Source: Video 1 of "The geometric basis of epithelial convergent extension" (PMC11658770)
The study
The authors reanalyse published whole-embryo light-sheet recordings of gastrulating Drosophila, in which cell outlines were segmented and tracked. They use cell geometry to infer tension at cell contacts and ask which shape changes and neighbour exchanges are driven locally and which by outside forces.

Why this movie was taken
It gives the whole-embryo overview of the tracked dataset. The embryo is wild type with a membrane label (CAAX-mCherry). Frames show rendered cell outlines, not raw fluorescence. Top: cells on the ellipsoidal embryo surface in 3D; bottom: the same cells in a flat map projection, distorted near the poles. One side is shown; head at left, dorsal up. Colours are labels fixed to tracked cells, not a signal: trunk cells are coloured in bands along the dorsal-ventral axis (red and orange: dorsal ectoderm, future amnioserosa; green to purple: lateral ectoderm, or germ band). White: head cells. Dark grey: cells classed as invaginating. Light grey: cells after a division. Data were taken every 15 s; the printed clock runs from 0 to 49 min. No scale bar.

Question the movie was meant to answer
How do cells in different regions of the embryo surface move, change shape and rearrange during gastrulation?

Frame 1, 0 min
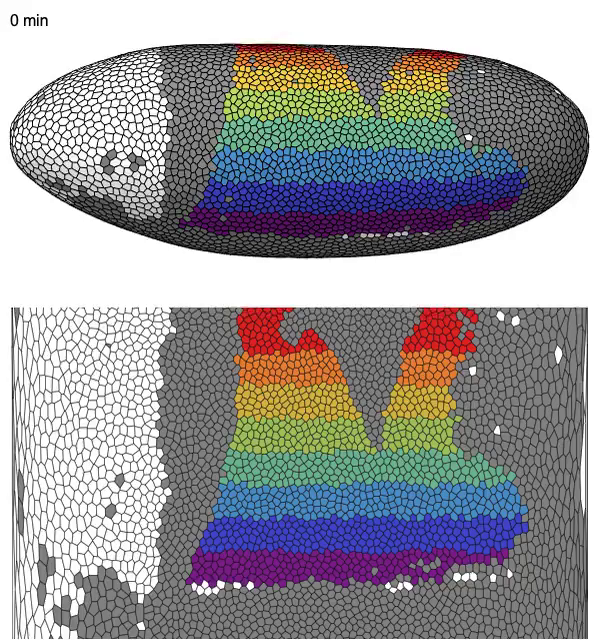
The system is the Drosophila embryo at the onset of gastrulation, when a single epithelial layer of several thousand cells encloses the yolk. From other work, dorsal-ventral and head-tail patterning genes tell each region where to build actomyosin. Apical myosin folds the ventral mesoderm and posterior midgut inward, while myosin enriched on dorsal-ventrally oriented contacts drives lateral ectoderm cells to swap neighbours, narrowing and lengthening the germ band. Dorsal cells, including the future amnioserosa, flatten and stretch. Because the sheet is continuous, each region also pulls on the others, so the question is which cells reshape actively and which are deformed from outside.

For now the sheet is still essentially unfolded. Trunk cells are compact, roughly isotropic polygons of similar size from dorsal to lateral, with no obvious stretching, and no furrow interrupts the surface. The straight bands are no evidence of order, since they are probably labels assigned near this time. The invaginating class likewise marks fate in hindsight: the strip behind the head is probably the cephalic furrow, the ventral strip the mesoderm, the posterior cap mostly posterior midgut, and the dorsal wedge splitting the trunk bands a transverse dorsal fold. All these cells are still at the surface.

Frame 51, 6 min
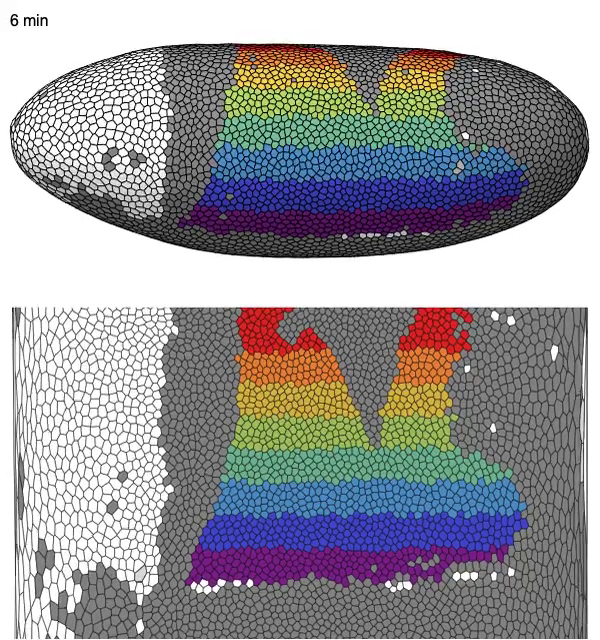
The embryo is still in its pre-folding phase. Over six minutes the trunk cells keep their compact shapes and nearly all their neighbours, so neither band narrowing nor tissue lengthening is yet apparent, and all cells fated to invaginate remain at the surface.

The sheet is not completely still, though. The whole flank, including the ventral edge of the germ band, creeps dorsally by about a third of a cell diameter, while cells near the dorsal midline and in the presumptive mesoderm barely move. Posterior dorsal cells drift slightly forward and head cells slightly back, so the presumptive cephalic furrow strip and dorsal wedge narrow a little. In other recordings of this stage, a weak flow from ventral to dorsal precedes furrowing and is attributed to basal myosin that is sparser ventrally (PMC5843464). The drift here probably reflects that flow, because rolling of the whole embryo would have carried the two midlines along too.

A cell in the posterior flank and one near the ventral head are newly classed as post-division. Isolated divisions this early would be unusual, so tracking errors are plausible.

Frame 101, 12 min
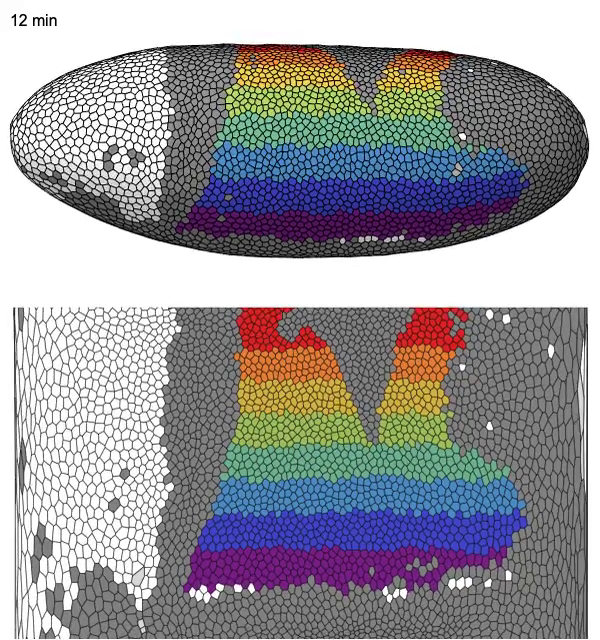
The ventral tissue now seems to be starting to pull. From about 7-9 min the ventral edge of the germ band turns toward the ventral midline, while lateral and dorsal cells keep edging dorsally. The most ventral ectoderm band therefore widens by roughly a cell diameter. With no clear sign of neighbour exchange, its cells are being stretched. Opposite motions on the two sides also rule out embryo rotation as the sole cause of the drift.

The likely source is the presumptive mesoderm, where cell outlines crowd together along the ventral midline, consistent with early apical constriction. In other recordings, Twist and Snail activate medial apical myosin there, drawing in neighbouring ectoderm before the furrow closes. Widening is the opposite of germ-band convergence, so this deformation looks imposed from outside.

Posterior dorsal cells drift further forward and dorsal head cells further back, narrowing the presumptive cephalic furrow strip dorsally and, slightly, the dorsal wedge. These tissues still lie at the surface.

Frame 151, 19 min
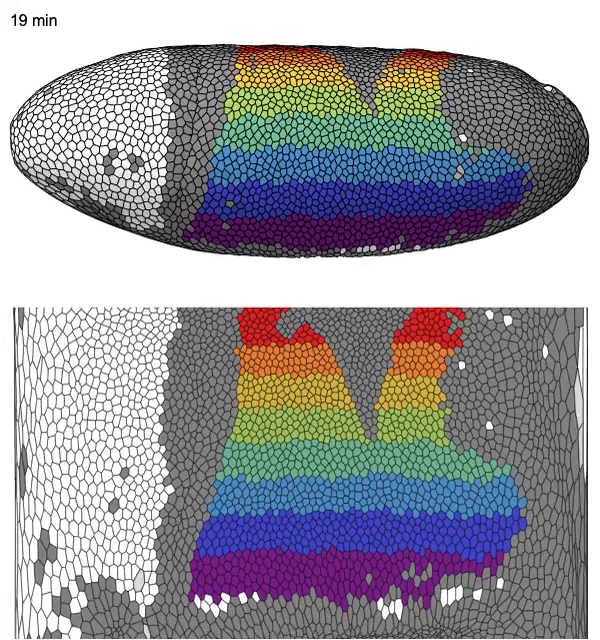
Ventral furrow formation has moved from the first hint of tension to strong traction on the ectoderm, mostly after about 16 min. The ventral ectoderm edge advances a further one to two cell diameters toward the midline, where mesodermal outlines are now densely packed. The flanking mesoderm and most ventral ectoderm cells are drawn out along the dorsal-ventral axis, while more lateral rows stretch little and dorsal rows still edge dorsally. This graded response in largely intact rows fits a pull from the constricting mesoderm, with the ectoderm yielding passively. The germ band has widened ventrally without lengthening, so convergent extension is not yet evident.

The posterior dorsal surface, smooth earlier, has developed a notch since roughly 16–18 min, probably the posterior midgut primordium starting to flatten or bend inward. From other work, Fog-dependent apical myosin drives this. The presumptive cephalic furrow strip narrows slightly on the flank, possibly as the furrow initiates, but most of its cells remain at the surface.

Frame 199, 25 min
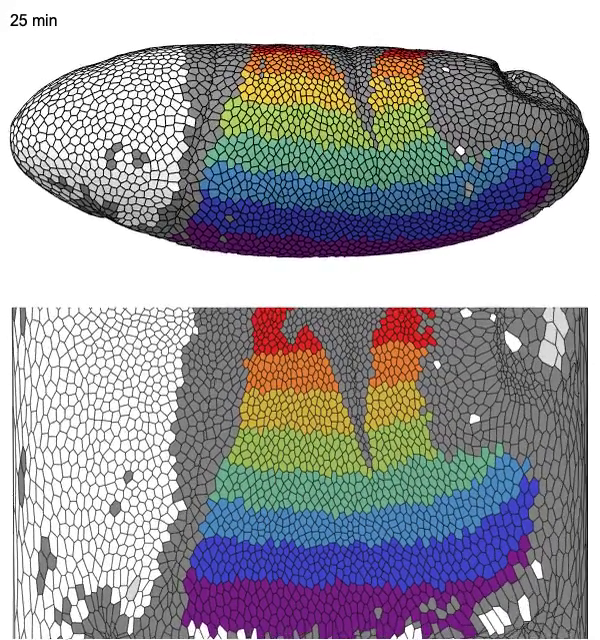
The ventral furrow has now taken nearly all the trunk mesoderm off the surface, and the rest of the sheet follows. From about 19 min the flank reverses its dorsal creep and moves ventrally by about three to four cell diameters, fastest after 22 min, bringing the most ventral ectoderm almost to the midline. The stretch spreads with it: ventral ectoderm cells stay drawn out along the dorsal-ventral axis, lateral cells become about 1.3-1.5 times as long in that direction as along head-to-tail, and dorsal bands lengthen dorsoventrally while shortening along the head-tail axis. All this is probably passive, as ventral tissue pulls and neighbouring folds take up surface.

The posterior notch deepens and shifts forward with densely packed outlines, supporting posterior midgut invagination. Alongside it, the germ band's rear end lengthens slightly and curls dorsally around the pole. This looks like the onset of germ-band extension, but the mid-trunk bands have not clearly narrowed and few neighbours have been lost, so midgut pull may contribute as much as intercalation.

A crease and a thinner presumptive strip on the flank indicate that the cephalic furrow is folding. The dorsal wedge is also narrowing markedly, with a slight dorsal dip suggesting that a transverse fold is starting.

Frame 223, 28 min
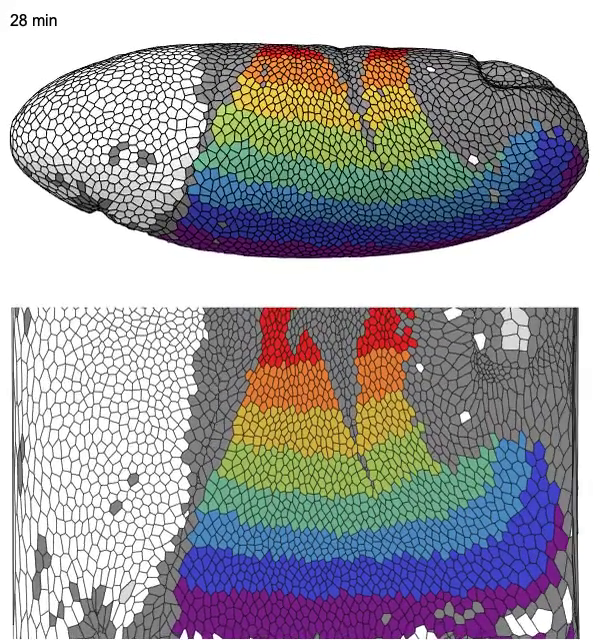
Germ-band convergent extension is now starting, and much of it is so far recovery from stretch. Lateral and dorsal rows keep moving ventrally while the ventral ectoderm comes to rest at the midline, so the lower lateral and ventral bands that stretched earlier now narrow. The germ band lengthens at both ends: ventrally it advances slightly toward the head, and its tail moves further, dorsally around the posterior pole. Mid-trunk cells are still longer dorsoventrally than head-to-tail but are becoming rounder, which narrows the bands without any exchange. A few neighbour exchanges add to this: about 3% of lateral contacts are lost in three minutes, slightly above the earlier background, and about three in four of those lost lay between head-tail neighbours. That is the contact expected to shrink under planar-polarised junctional myosin. Midgut pull probably still helps at the tail.

The midgut primordium shifts steadily forward under a sharper lip, its outlines packed tightly, while cells between it and the germ band are drawn out toward it. Dorsal bands keep lengthening dorsoventrally, probably passively, as the germ band converges.

The cephalic furrow has internalised about half of its flank strip, leaving head and trunk nearly touching ventrolaterally; dorsally the strip remains wide. The dorsal wedge is also closing near its lateral tip, where trunk cells now meet across it.

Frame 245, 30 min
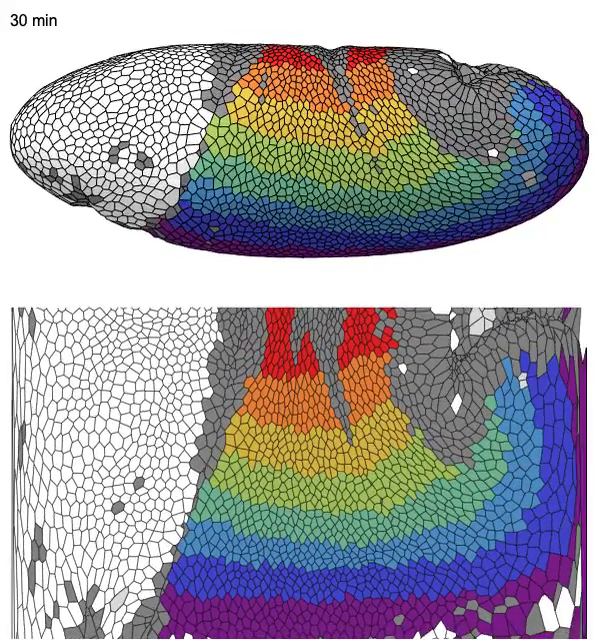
Germ-band extension and posterior midgut invagination are now advancing together, and the tail accelerates sharply from about 28.5 min. It shifts only slightly at first, then sweeps about three cell diameters up around the posterior pole and toward the dorsal side, roughly doubling its speed. The midgut's front lip moves toward the head at a steadier pace, while an arc of tightly packed outlines spreads back around the sinking primordium, consistent with a second, rear lip turning inward. Midgut pull probably adds to the tail's burst. In the mid-trunk, lateral cells lose much of their dorsoventral stretch as their rows converge, and neighbour exchange rises: about 5% of lateral contacts are lost in three minutes, over four in five of them between head-tail neighbours. Shape recovery and oriented exchange therefore act together here.

Between the dorsal trunk and the tail, posterior flank cells form a nearly stationary pocket around which tissue turns: dorsal rows move ventrally, the tail dorsally and forward. Other recordings show similar vortex flows (PMC5843464).

The dorsal trunk shortens head-to-tail as the transverse fold takes in most of the wedge's lateral tip. Dorsally, the remaining cephalic furrow strip narrows as head cells shift back toward it.

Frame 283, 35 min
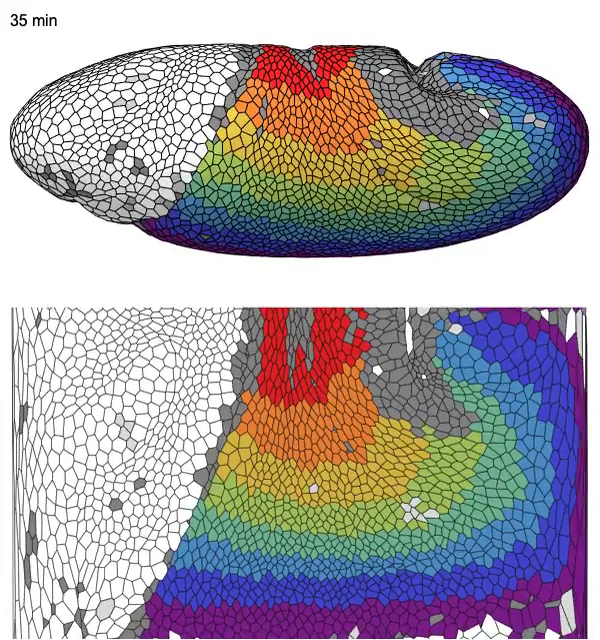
The germ band is now pushing forward along the dorsal side while the midgut primordium sinks. The tail advances about six more cell diameters at a fairly steady pace, and the packed arc that bordered the primordium's rear largely leaves the surface, leaving tail cells almost at the deep notch. Mid-trunk extension is at its fastest, about 5% per minute head-to-tail. Lateral cells have lost nearly all their stretch, while six to eight percent of their contacts are lost every three minutes, about nine in ten between head-tail neighbours. Oriented neighbour exchange has therefore probably become the main source of extension. The band's ventral front also edges headward.

Future amnioserosa cells become more elongated dorsoventrally as they slide ventrally, and their outlines enlarge by about half. Stretching between the germ band and folds probably contributes, but these cells also flatten from columnar to squamous (PMC3817131), which the spreading fits. The dorsal ectoderm just below them is instead starting to round up. The transverse fold takes in most of the wedge's lateral part: after about 34 min its slit breaks into isolated cells and trunk cells meet across it. Dorsally, the cephalic furrow strip also thins as head cells approach.

A small cluster of post-division cells appears in the posterior flank after about 34 min, with scattered ones in the head. Clustering makes real divisions more likely than tracking errors, probably the first mitotic domains, in which neighbours divide together.

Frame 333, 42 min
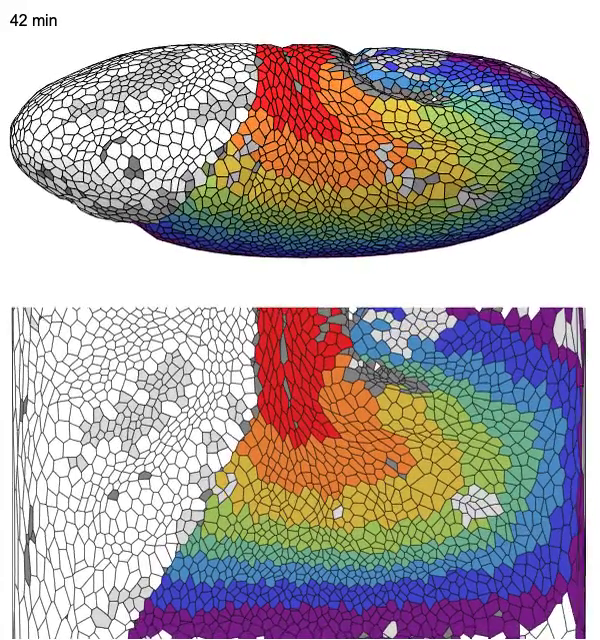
The posterior midgut primordium has now nearly all gone inside. Mostly between 37 and 40 min its remaining flank cells leave the surface, leaving a thin, crowded strip squeezed between posterior flank and tail. The germ band's tail advances about six more cell diameters headward, holding its pace until about 40.5 min and then slowing. Lateral rows still narrow while their cells stay compact and exchange neighbours, still mostly between head-tail pairs, so oriented intercalation continues.

The posterior flank pocket now visibly turns: its ventral part moves rearward, its dorsal edge forward. Future amnioserosa cells slide ventrally, enlarge further, and their lower tip is dragged backward, suggesting shear from the turning flank on top of their flattening. The transverse fold shrinks to slivers, and the dorsal cephalic furrow strip disappears, bringing head cells against the trunk.

Divisions spread in patches: an oblique band of small daughters grows in the dorsolateral head from about 36 min, and another patch appears in the dorsal tail from about 39 min. This strengthens the mitotic-domain reading; in other work, local String (Cdc25) expression triggers such division groups.

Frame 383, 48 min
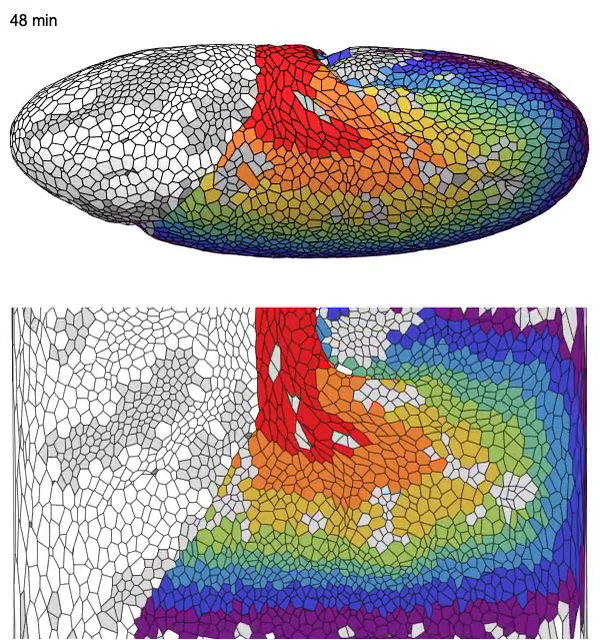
Germ-band extension has entered a slower phase while mitosis spreads through the ectoderm. The tail advances only three to four cell diameters headward, at about half its previous speed, and the ventral and lateral bands narrow less quickly. Neighbour exchange goes on at a similar rate in the mid-trunk, but only about two thirds of the lost contacts now lie between head-tail neighbours, against nearly nine tenths before. Extension may thus be waning partly because exchanges are less well aligned. The posterior flank pocket keeps turning, its lower part rearward and its dorsal edge forward, dragging the lower tip of the future amnioserosa backward as that tissue shortens head-to-tail.

The last midgut strip leaves the surface by about 47 min, bringing tail and flank cells together.

From about 43-44 min, separate post-division clusters appear along the dorsolateral trunk, while head and dorsal tail patches enlarge. Their grouping supports mitotic domains. In other work, oriented divisions contribute to late extension, but orientation is not resolved here.

Among future amnioserosa cells, the new post-division labels are doubtful: these cells normally stop dividing before gastrulation. Each pale pair replaces a large cell already at the surface, which is cut in two within seconds, while nearby fold slivers shrink away separately. The labels are therefore probably segmentation or tracking splits of big flat cells, though true divisions cannot be excluded.

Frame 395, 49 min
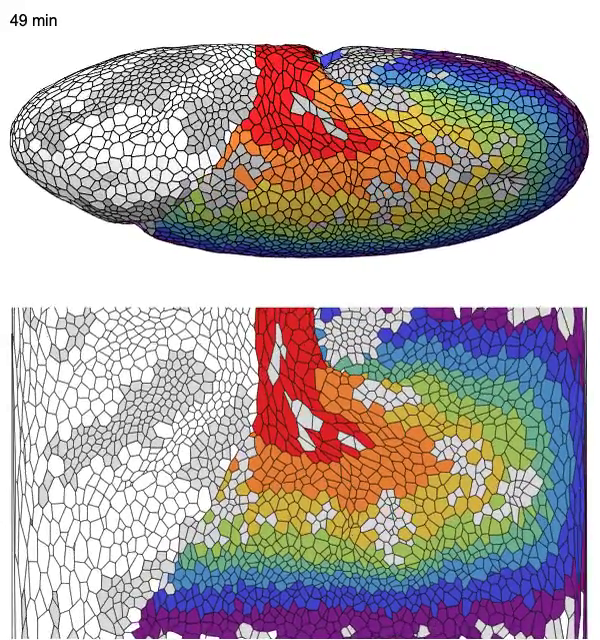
Mitosis is now the most obvious change in the ectoderm, while large-scale flow has slowed to a creep. Over about a minute, the post-division clusters along the dorsolateral trunk and posterior flank gain cells, mostly at their edges or in gaps between daughters. This fits local groups entering division nearly together, as expected if String controls timing. Head patches grow only slightly. A few new labels near the ventral midline could be dividing midline cells, but tracking is less certain there.

The tail edges headward by less than a cell diameter, and the ventral and lateral bands keep essentially the same width, so little convergence can be resolved over so short a time. The future amnioserosa's lower tip still slips slightly rearward, with its cells drawn out along that direction, consistent with continuing shear from the turning flank. A few more pale pairs appear inside this tissue, again where single large surface cells stood moments before. They are scattered rather than clustered like the trunk divisions, which still favours segmentation or tracking splits of flattened cells.

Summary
The embryo's single epithelial sheet is reshaped by a few active regions that pull on the rest. Until about 12 min, most cells stayed compact and the flank crept dorsally. Between about 9 and 25 min the ventral mesoderm crowded and then left the surface, stretching the neighbouring ectoderm and, from about 19 min, drawing the flank ventrally by three to four cell diameters. The posterior midgut began to indent at about 16-18 min, and the cephalic furrow and a transverse dorsal fold then took in more surface. From about 25 min the germ band narrowed and lengthened, first largely as stretched cells regained their shape, then increasingly by neighbour exchange, mostly between head-tail neighbours; other work links this to planar-polarised myosin. Its tail sped up sharply from 28.5 min, probably helped by midgut pull, held its pace until about 40.5 min and then slowed to about half. The midgut had left the surface by about 47 min. Future amnioserosa cells were stretched, sheared and more than doubled their outline area, probably by outside pull and their own flattening. Divisions appeared in patches from about 34 min and spread until 49 min.

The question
The movie answers it well for movement, shape and rearrangement. At 19 min, ventral ectoderm cells are elongated toward the constricting mesoderm; at 25 min lateral cells are 1.3-1.5 times longer dorsoventrally than head-to-tail, and they are nearly round again by 35 min. Contacts can be followed: in the lateral mid-trunk about 1% are lost per three minutes before 18 min, a background level, about 3% at 24-27 min and six to eight percent at 30-39 min, about nine in ten then between head-tail neighbours. Extension there peaks at about 5% per minute at 30-36 min. Pairs whose tracks are lost are not counted, so the exchange values are approximate. Head cells move back to meet the trunk. Internalised cells disappear from view, and no tension or myosin is shown, so active and passive roles remain interpretations from one embryo.

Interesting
1. The ventral ectoderm is stretched dorsoventrally (9-25 min) before the germ band converges. The stretch might recruit or orient junctional myosin, or merely precede it. The sequence is clear, but published tests disagree: one finds myosin recruitment following strain rate and weaker, slower extension in *twist* mutants (PMC9672098), another finds no significant change in myosin polarity or junction shrinkage and faster extension (PMC11081494). Blocking the furrow optogenetically in an otherwise wild-type embryo, with myosin imaging, could help decide.

2. Pale pairs within the future amnioserosa at 43-49 min look like fold cells returning to the surface, but each replaces a large cell already there, cut in two within seconds, while fold slivers shrink separately. Segmentation splits are the likeliest explanation and re-emergence is unlikely; true division remains possible and would be surprising. Raw membrane images or a nuclear label would decide.

3. Extension slows while neighbour exchange continues but becomes less aligned with the head-tail axis (about two thirds of lost contacts after 42 min, nearly nine tenths before). Loss of order may weaken extension, and dividing cells may add to it, though mid-trunk extension already declines from about 36 min, before trunk division clusters spread at 43-44 min. I am moderately confident, since few late exchanges were counted. Comparing exchange alignment in *string* mutants would separate the two.

